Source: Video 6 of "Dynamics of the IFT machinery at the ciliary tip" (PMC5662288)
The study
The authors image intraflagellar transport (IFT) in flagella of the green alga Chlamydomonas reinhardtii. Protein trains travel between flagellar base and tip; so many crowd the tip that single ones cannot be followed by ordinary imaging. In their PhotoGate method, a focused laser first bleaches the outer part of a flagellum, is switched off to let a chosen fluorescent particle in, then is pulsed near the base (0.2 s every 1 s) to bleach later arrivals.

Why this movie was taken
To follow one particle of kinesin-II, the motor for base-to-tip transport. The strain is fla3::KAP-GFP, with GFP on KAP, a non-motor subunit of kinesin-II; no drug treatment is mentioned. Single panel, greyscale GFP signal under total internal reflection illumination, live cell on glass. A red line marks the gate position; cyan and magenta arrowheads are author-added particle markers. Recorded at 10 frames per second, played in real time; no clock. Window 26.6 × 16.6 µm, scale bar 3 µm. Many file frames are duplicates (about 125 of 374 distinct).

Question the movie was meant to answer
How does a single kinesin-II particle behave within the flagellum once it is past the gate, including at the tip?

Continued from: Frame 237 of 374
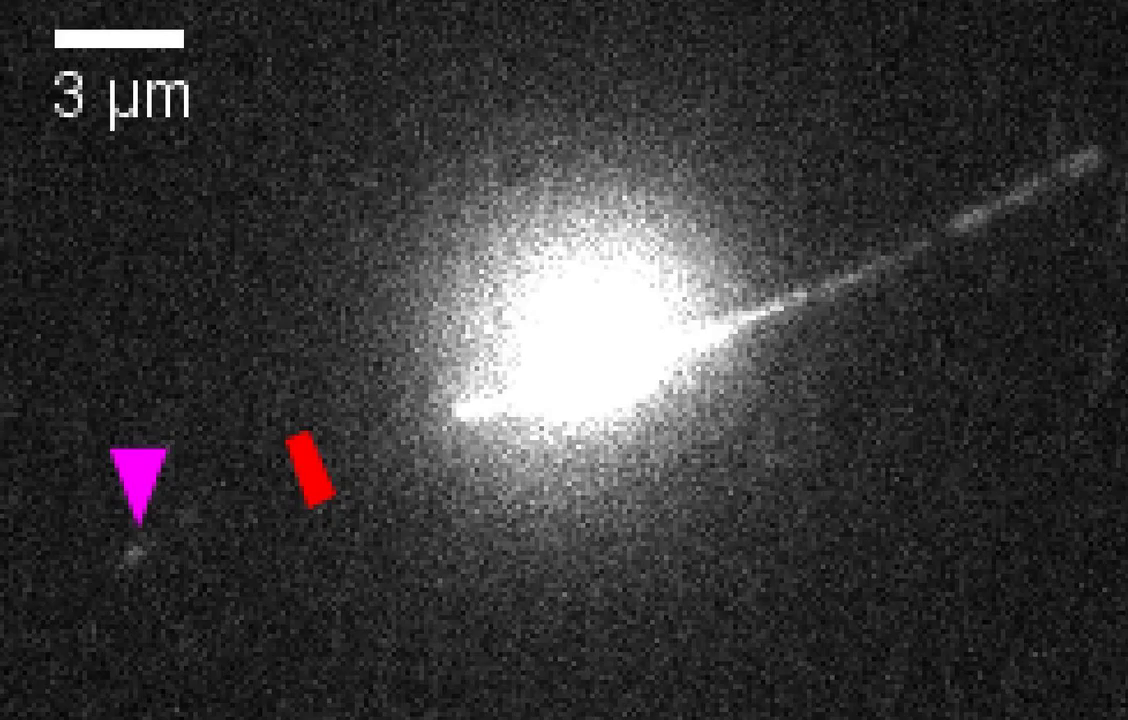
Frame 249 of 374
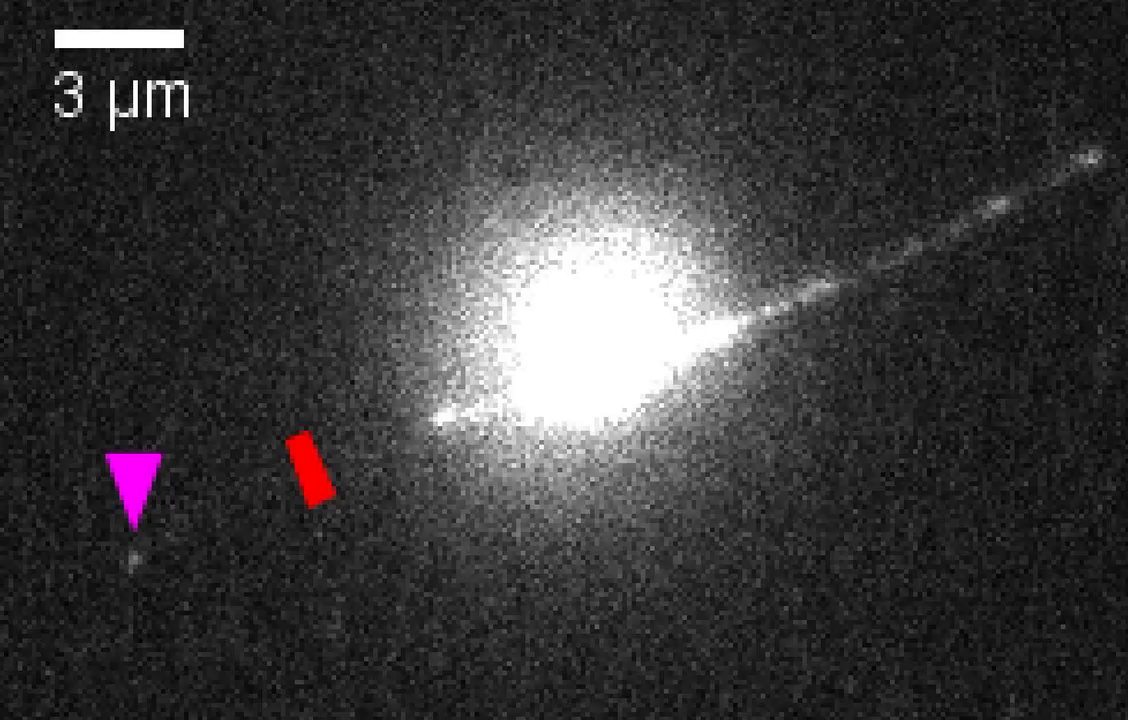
Kinesin-II is still held at the flagellar tip, now about 2.7 s after it stopped there. Over the latest 0.4 s the marked KAP-GFP spot becomes compact and stays within about 0.2 µm, whereas detached motors would probably have spread by about 1 µm. This supports binding to the axoneme or to remaining tip-bound IFT material, though which one cannot be seen. The faint patch closer to the base does not reappear, so it gives no support for motors having escaped.

Toward the base of the same flagellum, kinesin-II is probably entering on a new train: a bright KAP-GFP particle draws away from the cell-body glare, advancing about 0.5 µm outward at just over 1 µm/s. It is still more than 3 µm short of the gate, so the tip particle remains isolated. In the intact flagellum, a spot moves about 0.6 µm tipward in 0.3 s, close to the usual 2 µm/s, suggesting that anterograde transport is running normally there.

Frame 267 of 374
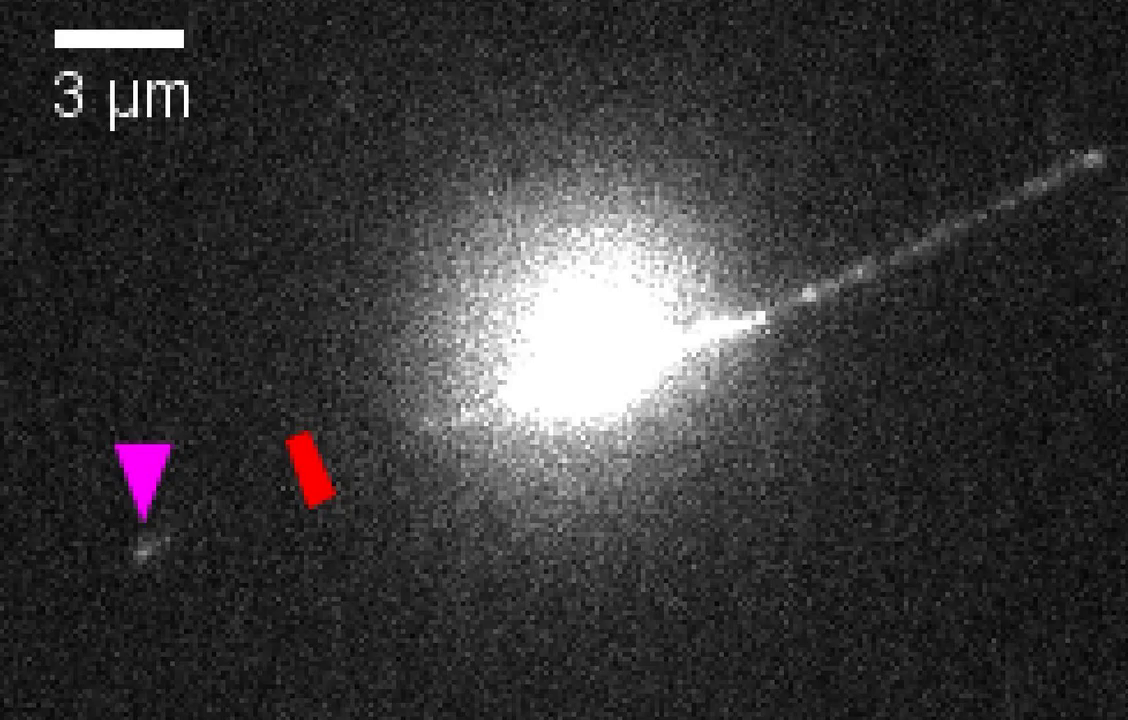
Kinesin-II at the tip is loosening again without leaving. About 3.3 s after it stopped, the marked KAP-GFP signal draws out into a short streak along the flagellum, peaks about 0.6 µm back toward the base, then returns roughly half that distance tipward. A dynein-driven train would have moved about 1.8 µm toward the base in the same 0.6 s, so this reversal argues against a retrograde ride. It is also short for wholly free diffusion, so motors probably detach briefly and rebind, or remain tethered loosely. The streak could instead be two motor groups partly separating, too faint here to resolve. The firm hold in my last note was therefore only temporary.

A fourth gate pulse dims the bright particle that had emerged near the cell body, although it was still about 3 µm short of the gate. The beam's flanks probably bleached it, so that kinesin-II is likely still travelling unseen. The weaker basal signal has not recovered in the 0.3 s since.

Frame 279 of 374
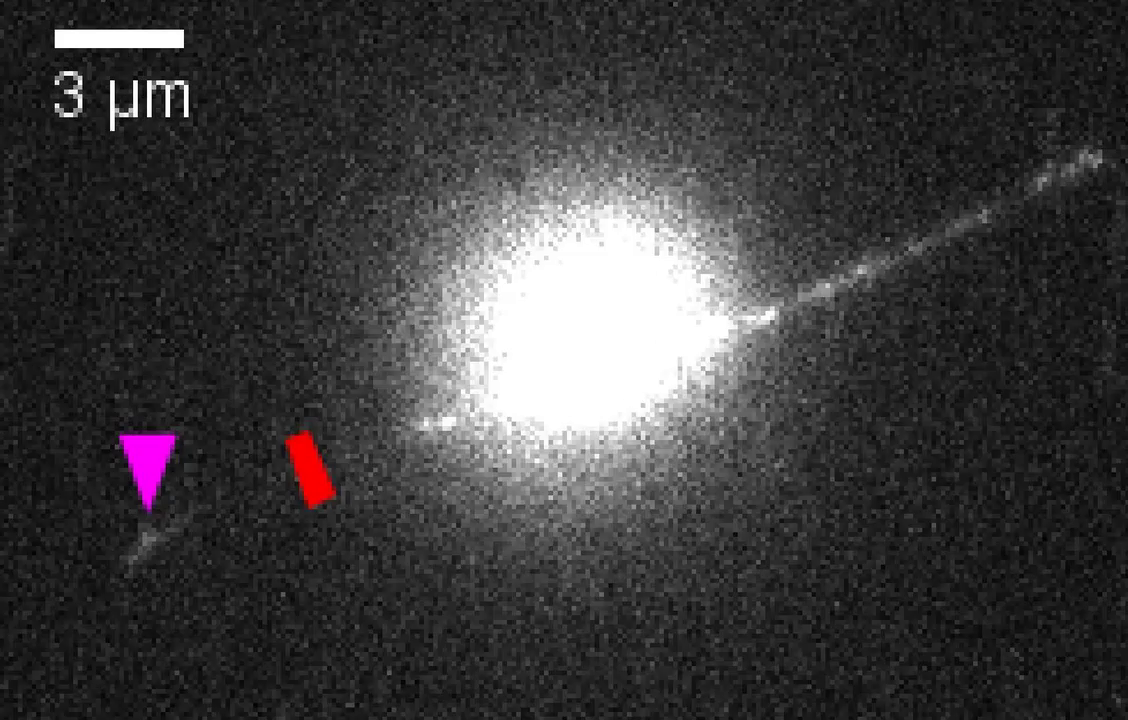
Kinesin-II at the tip is loosening further, about 3.7 s after it stopped. The marked KAP-GFP signal first pulls in tipward by about 0.2 µm and dims. Within the next 0.2 s it draws out along the flagellum, showing two weak patches about 0.6 µm apart and then a streak about 1 µm long. A very faint tail reaches perhaps 1 µm farther toward the base. Spreading while part of the signal remains at the tip fits some motors detaching and diffusing while others stay bound; a retrograde train should carry a compact group one way. One fast-moving group blurred within each exposure could look similar, and the tail is too faint to prove escape.

Near the cell body, the basal KAP-GFP lost at the fourth pulse has returned as two patches at the edge of the glare, probably newly supplied kinesin-II. They remain nearly 3 µm short of the gate, with no fluorescent particle seen crossing it.

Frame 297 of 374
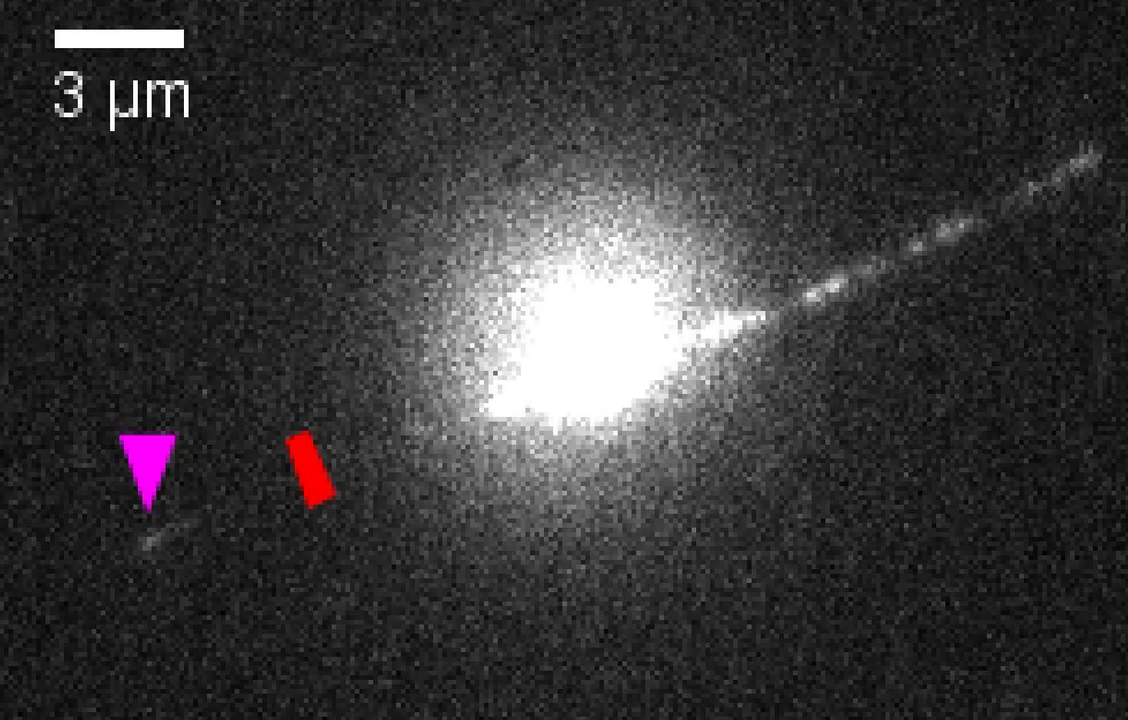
Kinesin-II keeps shuttling within about 1 µm of the flagellar tip, about 4.3 s after it stopped there, and still has not made a clear exit. Over 0.6 s the marked KAP-GFP signal first shifts about 0.3 µm tipward and dims. It then moves some 0.7 µm toward the base in 0.2 s and partly returns in the next 0.1 s. The baseward step alone would suit dynein's speed of about 3 µm/s, but the quick reversal fits diffusion with intermittent rebinding better.

The signal is now a spot with a faint tail reaching roughly 1.3 µm toward the base. Such a tail was barely visible before; its return makes motors spreading from the tip more plausible, although blur of one moving group is not excluded.

A fifth gate pulse removes the two KAP-GFP patches near the cell body, probably by bleaching, and no fluorescent particle crosses the gate afterward. The tip signal is weakest just after the pulse but partly recovers, so bleaching alone cannot explain that dip.

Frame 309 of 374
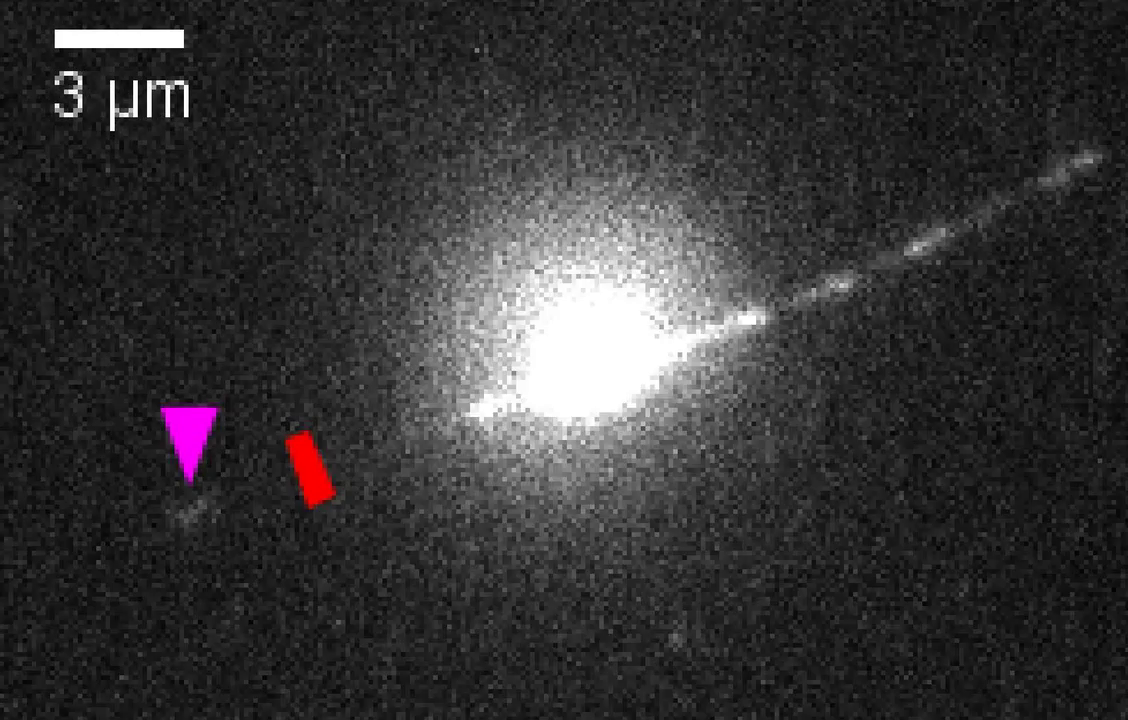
Kinesin-II is now leaving the flagellar tip, about 4.7 s after it stopped there, and it moves like motors diffusing rather than riding a train. The marked KAP-GFP signal shifts about 1.1 µm toward the base in 0.4 s. That average is close to dynein's roughly 3 µm/s, but the path is uneven: about 0.8 µm comes in the first 0.1 s, far too fast for dynein, then a slight tipward step, then two smaller baseward steps. The signal also broadens into a dim streak instead of staying compact.

As the main spot moves off, a faint patch about 1.3 µm tipward of it shows briefly and then fades, so a few motors may have stayed behind. The tip now lacks visible KAP-GFP, which makes this the clearest departure so far, though with 3 µm left to the gate the motors could still diffuse back.

KAP-GFP near the cell body extends slightly outward, but no particle is seen crossing the gate, so the departing motors probably came from the tip.

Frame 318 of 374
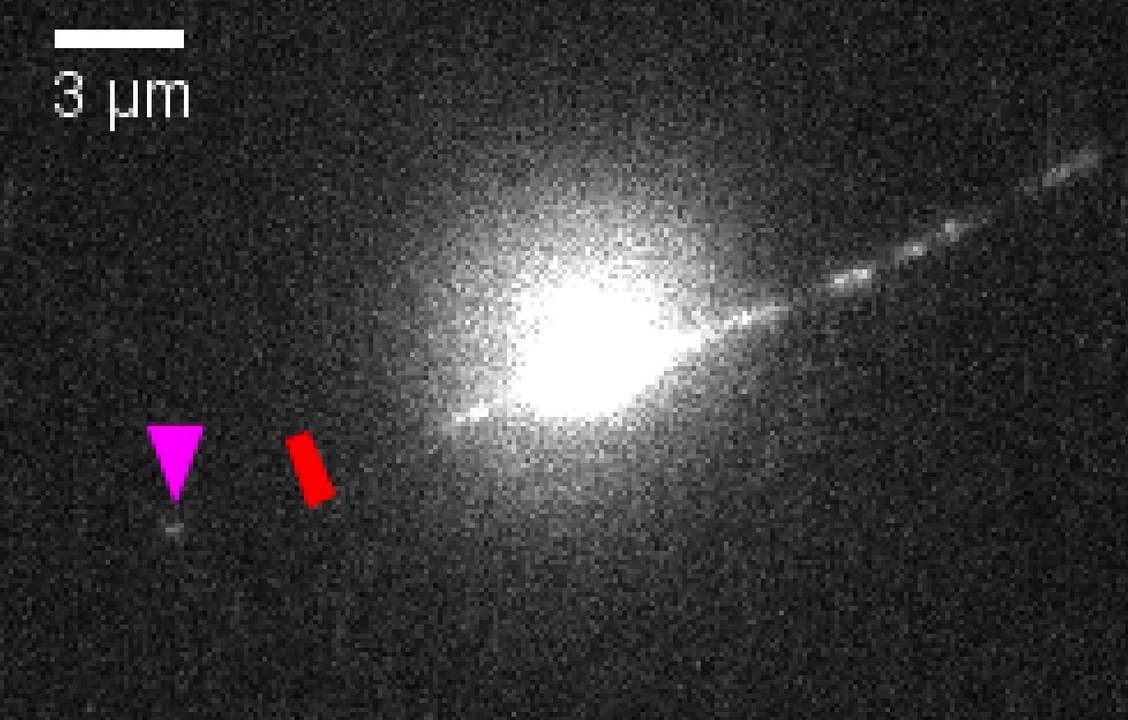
Kinesin-II has reversed partway back toward the tip, about 5 s after it first stopped there, so the departure I described was not one-way. The marked KAP-GFP signal hardly moves at first. By the end, 0.2 s later, it lies about 0.5 µm farther tipward, as a compact dot rather than a streak, about 3.5 µm from the gate. A dynein-driven train should have continued toward the base, so diffusion fits better, although motors that rebound the axoneme and walked tipward could cover the same distance. A faint patch briefly appears about 1.2 µm tipward of the main spot, weakly suggesting that a few motors remain near the tip.

A sixth gate pulse leaves the dot visible. A dim speck just baseward of the gate appears once before the pulse and not after, too briefly to call a bleached arrival. Near the cell body, KAP-GFP dims, yet its outer end extends about 0.6 µm, consistent with kinesin-II still entering.

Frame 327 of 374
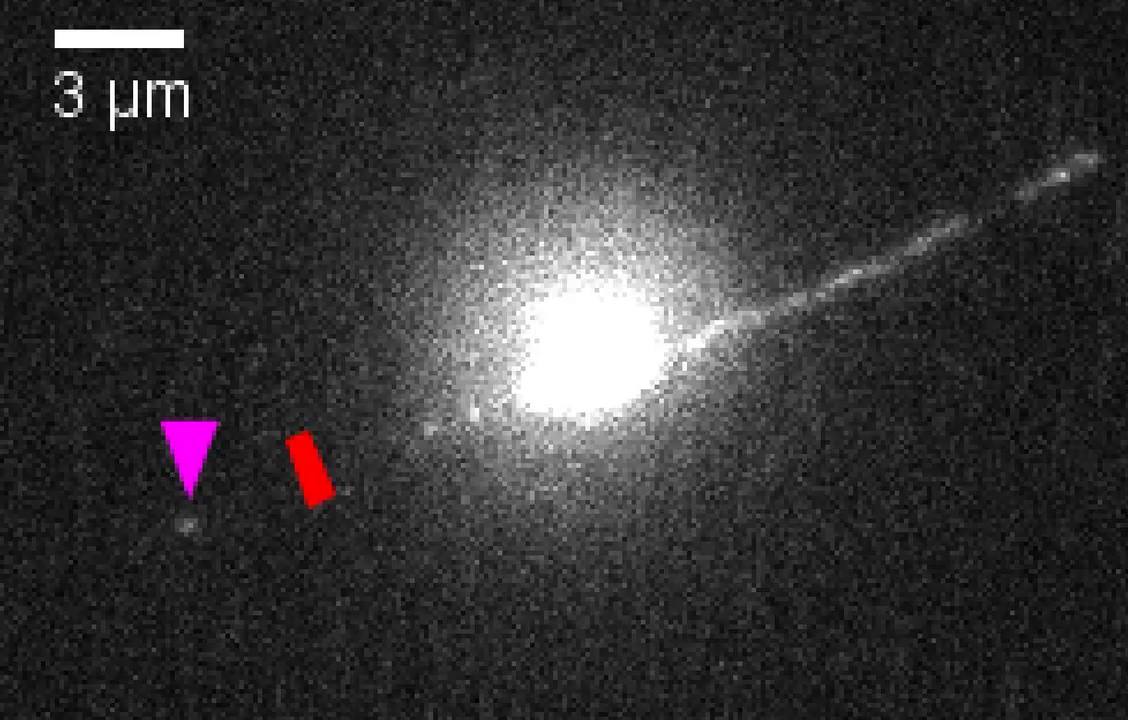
Kinesin-II keeps moving back and forth behind the tip, about 5.3 s after it first stopped there, as expected of motors diffusing along the flagellum. The marked KAP-GFP signal drifts about 0.3 µm tipward over 0.2 s, stretching into a streak nearly 1 µm long, then reappears as a compact dot about 0.6 µm closer to the base only 0.1 s later. The tipward drift alone would suit kinesin-II that had rebound and was walking, but the return is about twice dynein's usual speed. The streak could be motion during the exposure or motor groups briefly separating. Net progress is only about 0.35 µm baseward, leaving roughly 3 µm to the gate.

Near the cell body, KAP-GFP resolves into two spots, and the outer one advances about 0.5 µm at nearly 2 µm/s, probably on an anterograde train. It is still almost 3 µm short of the gate, so it has not mixed with the marked motors.

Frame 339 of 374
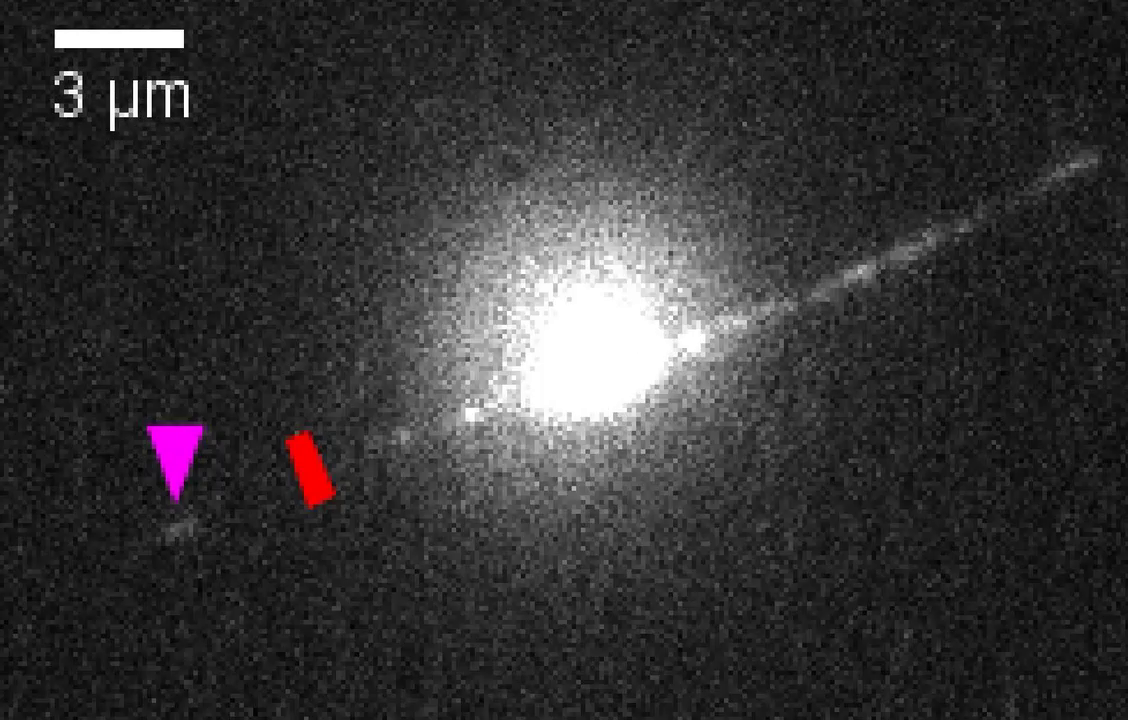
The departing kinesin-II still wanders behind the tip without making headway toward the cell body, as expected when diffusion rather than a motor moves it. Over 0.4 s the marked KAP-GFP signal shifts about 0.35 µm baseward and then 0.6 µm tipward. After a smaller baseward step it ends only about 0.2 µm tipward of where it began. A dynein-driven train would have covered more than 1 µm one way. The signal is dim and drawn out along the flagellum, so motion blur or several loosely grouped motors are both possible. This confinement is somewhat tight for free diffusion, so brief rebinding to the axoneme may be slowing it.

Near the cell body, the outer KAP-GFP spot keeps advancing, about 0.6 µm at roughly 1.5 µm/s, which supports an anterograde train. The inner spot brightens but stays put, perhaps kinesin-II waiting on a paused or assembling train. With no gate pulse in this interval, the advancing spot has come within about 2.3 µm of the gate, still separate from the marked motors.

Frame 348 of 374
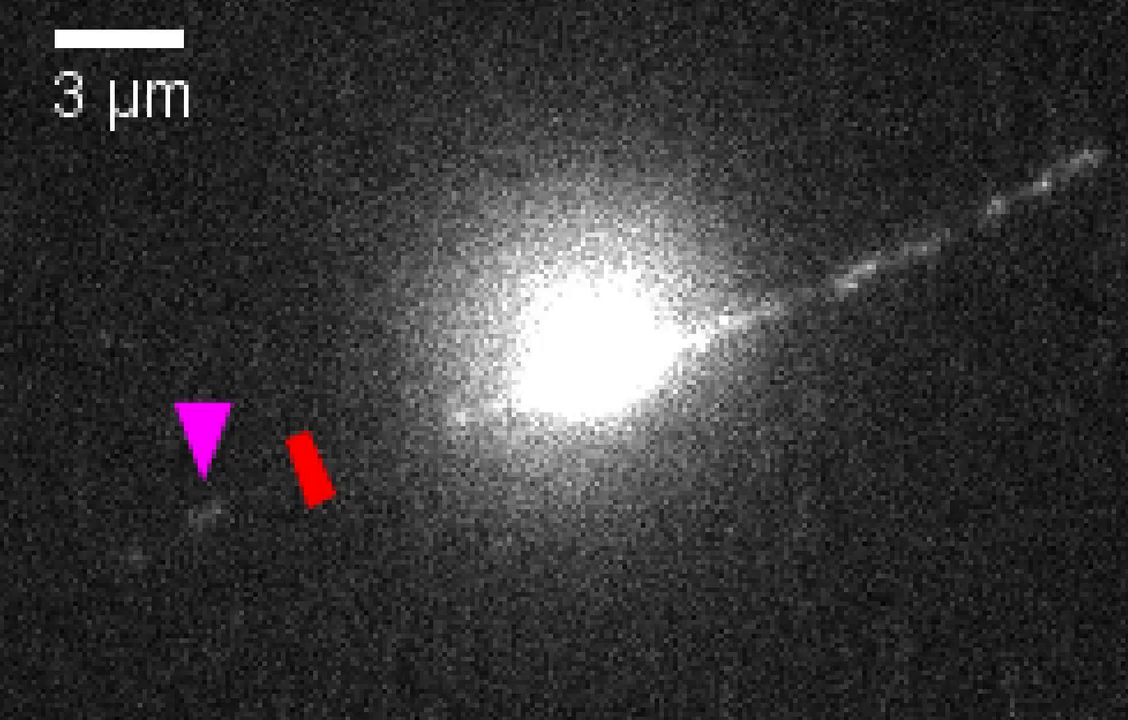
Kinesin-II now appears to be spread along the outer flagellum as at least two groups, as expected if motors detach and diffuse independently. The marked KAP-GFP spot hardly moves at first, then lies about 0.8 µm closer to the cell body 0.2 s later, about 2.5 µm from the gate. That step alone would suit dynein's speed, but after the earlier reversals diffusion remains likelier. A second, weaker patch shows tipward of it both before and after the gate pulse, within about 0.1 µm of where the particle first stopped. Though dim, it stands clearly above background, so motors left behind or rebound at the tip become more plausible, and separate groups explain the earlier streaks better than pure motion blur.

The seventh pulse removes the outer KAP-GFP spot that had been approaching the gate and weakens the inner one. Those motors are probably bleached rather than gone, so the marked kinesin-II stays distinguishable from later arrivals.

